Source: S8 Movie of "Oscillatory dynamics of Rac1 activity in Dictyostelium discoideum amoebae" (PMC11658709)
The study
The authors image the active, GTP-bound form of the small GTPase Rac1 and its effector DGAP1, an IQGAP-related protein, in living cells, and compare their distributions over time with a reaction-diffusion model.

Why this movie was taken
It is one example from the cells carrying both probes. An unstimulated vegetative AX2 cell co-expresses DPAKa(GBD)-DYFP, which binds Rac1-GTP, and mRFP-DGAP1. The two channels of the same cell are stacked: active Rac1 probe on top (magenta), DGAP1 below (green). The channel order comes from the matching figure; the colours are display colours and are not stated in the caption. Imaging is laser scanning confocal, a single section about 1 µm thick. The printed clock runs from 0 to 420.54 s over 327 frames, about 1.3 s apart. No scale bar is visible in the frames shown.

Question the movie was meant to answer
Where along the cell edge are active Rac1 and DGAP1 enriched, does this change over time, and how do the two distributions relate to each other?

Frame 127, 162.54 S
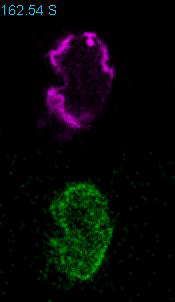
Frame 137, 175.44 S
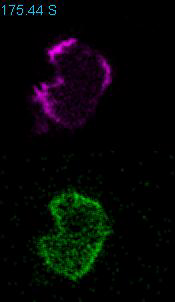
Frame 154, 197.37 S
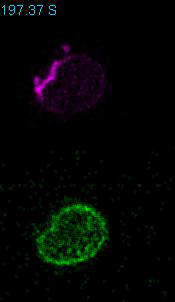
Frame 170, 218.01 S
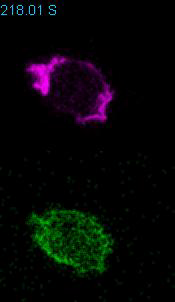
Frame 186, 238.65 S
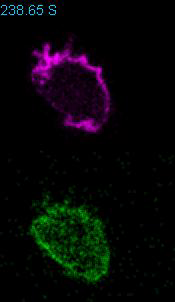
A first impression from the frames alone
The rotating pattern appears to keep its phase and handedness through a gap with no Rac1-GTP zone on that side. Seen: the two-ended pattern has been turning in one sense. At 179-192 s a Rac1-GTP zone sits on the upper part of the flank opposite the waist. By 197 s that side has no strong probe and DGAP1 almost encloses it. At 203-208 s a new zone forms on the same side but further along the established direction of turning, and becomes a full active end by 215-218 s. Inference: if the wave consisted only of visible Rac1-GTP feeding its own leading border, extinction should erase its position and sense. Something else may carry the phase: local DGAP1 loosening (already visible at about 203 s), Ras/PIP3 activity, a refractory zone of GAP or F-actin, or cell shape. Alternatives are sub-detection Rac1 activity, activity just above or below the thin section, or a new site placed opposite the survivor by lateral inhibition, which would land in about the same place.

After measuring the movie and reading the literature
A lost active patch returns; memory unproven
In this amoeba one of two active-Rac1 patches vanishes for about eight seconds and a new one appears a little further round, but its place fits "opposite the surviving patch" and "continued rotation" about equally well, and it then spreads both ways, so memory of the rotation is not shown.

The claim is that the two-ended Rac1 pattern keeps its phase and sense of turning while one end is absent. The decisive test came out inconclusive, and activity above or below the single optical section cannot be tested.

What is seen is a real collapse. The right-hand zone falls from 104 to 20 display units between 188 and 197 s and stays at the floor until about 203 s, while the opposite zone stays bright in the same plane (frames). DGAP1 fills the vacated edge. New Rac1 pixels appear at 201 s, further clockwise, and form a broad zone by 205-208 s. The cell outline has meanwhile shrunk by about 29%.

Where was the new zone born? A first measurement favoured the point opposite the survivor, but its window was centred there. Without that window, onset is at -20 to -25 degrees, between the antipode (-31 to -43) and extrapolated rotation (-11 to -17 from 160 s; -3 to -7 from 175 s). The longer fit does as well as or better than the antipode, the shorter fit misses. Only the grown zone, near -30, matches the antipode, and by then the longer fit's interval includes it too.

Handedness is not cleanly kept. The zone advances clockwise but also floods back over the old site by about 222-226 s, and later branches move in opposite senses.

Collapse and return of one end occurs in 4 of 4 dipole cells examined: this one, S2, S4 and S6. S6 is not rotating, so collapse and return do not require a rotating phase. The return is within about 30 degrees of the antipode in all four, but within 10 degrees only here, once grown; 0 of 3 elsewhere. I ran no chance test, so placement opposite the survivor is a tendency, and its cause is untested.

DGAP1 does not rescue the claim. Its border continues clockwise through the gap, but speeds up about sixfold, and the second band stays put. DGAP1 loss leads Rac1 gain by about 4 s at the event, but DGAP1 also leads before and after it, and in S7: 2 of 2 double-labelled movies measured. The paper's Fig 8C shows what I read as the same order.

The authors class this cell as an oscillating dipole; S2 Fig skips the gap. Their model has peaks that vanish and reappear displaced, and Fig 7 shows monopoles switching regime and direction. What remains new is small: one measured single-end collapse with an ambiguous birth angle. Many double-labelled rotating cells, imaged in volume, would be needed to decide.

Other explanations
1. Continued hidden phase of any carrier (DGAP1, Ras/PIP3, GAP, F-actin), about 25%. For: onset at -20 to -25 lies within the interval of the 160 s fit; the lower DGAP1 band's border keeps moving clockwise (342 at 191 s, 309 at 201, 300 at 206, 282 at 217; threshold 60). Against: the fit from 175 s, just before the loss, predicts -3 to -7 and misses; the DGAP1 border's speed jumps from -0.6 to -3.6 and then -1.5 deg/s; the other DGAP1 band stays near 50; the new zone spreads both ways. Ras, PIP3, GAP and F-actin were not imaged.
2. Rac1 activity outside the 1 micrometre section or below detection, about 20% as the whole account. For: area down about 29% at the gap; S2 keeps weak signal through its gap, and S6 keeps a faint spot. Against: seven frames at the floor while the other zone is bright in the same plane. Cannot be excluded here.
3. Editing, bleaching or scaling artefact, under 5%: no repeated frames, other zone bright throughout.
The DGAP1 lead itself is not special to the gap: the Rac1-DGAP1 anticorrelation is strongest with DGAP1 leading by 3 frames (2-4) in this movie, including the parts before (2 frames) and after (4 frames) the event, and by 2 frames (1-2) in S7, 2 of 2 double-labelled movies measured.

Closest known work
Nearest: PMC11658709 (source, opened). Same cell, classed as oscillating dipole; standing-wave peaks vanish and reappear displaced in its model; DGAP1-Rac1 order in Fig 8. Left as new: only the measured single-end collapse, its 8 s length, and the inconclusive birth angle.
PMC2581918 (opened): shape elongation, rotation, oscillation and intermediate patterns in vegetative and starved Dictyostelium; no Rac1-GTP or DGAP1.
PMC7877599 (opened): about 20 s memory of pseudopod position linked to SCAR/WAVE, favouring the same site; here the new zone is about 25-40 degrees from the old one.
PMC6432713 (opened): travelling Ras-GTP/PIP3 waves along the periphery, described with latrunculin A and caffeine; no Rac1.
PMC3310873 (search result only): excitable cortex with local memory and global inhibition; not opened.

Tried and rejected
The first birth-position test seemed to favour the antipode by 12-28 degrees; its window was centred on the antipode, and the window-free repeat removed that conclusion. The sector tables in a check began after the event (indexing error) and are replaced by a check. The first segmentation of S2, S4 and S6 was misplaced and redone. The automatic birth detector found only one event, at 69.7 s. The DGAP1 border failed at 196 s at threshold 55; threshold 60 is quoted. A rotation fit at threshold 40 from 160 s was unstable (interval -15 to 16). The printout for S4 at the stricter threshold was cut off in a check. No chance test of antipodal placement was run.

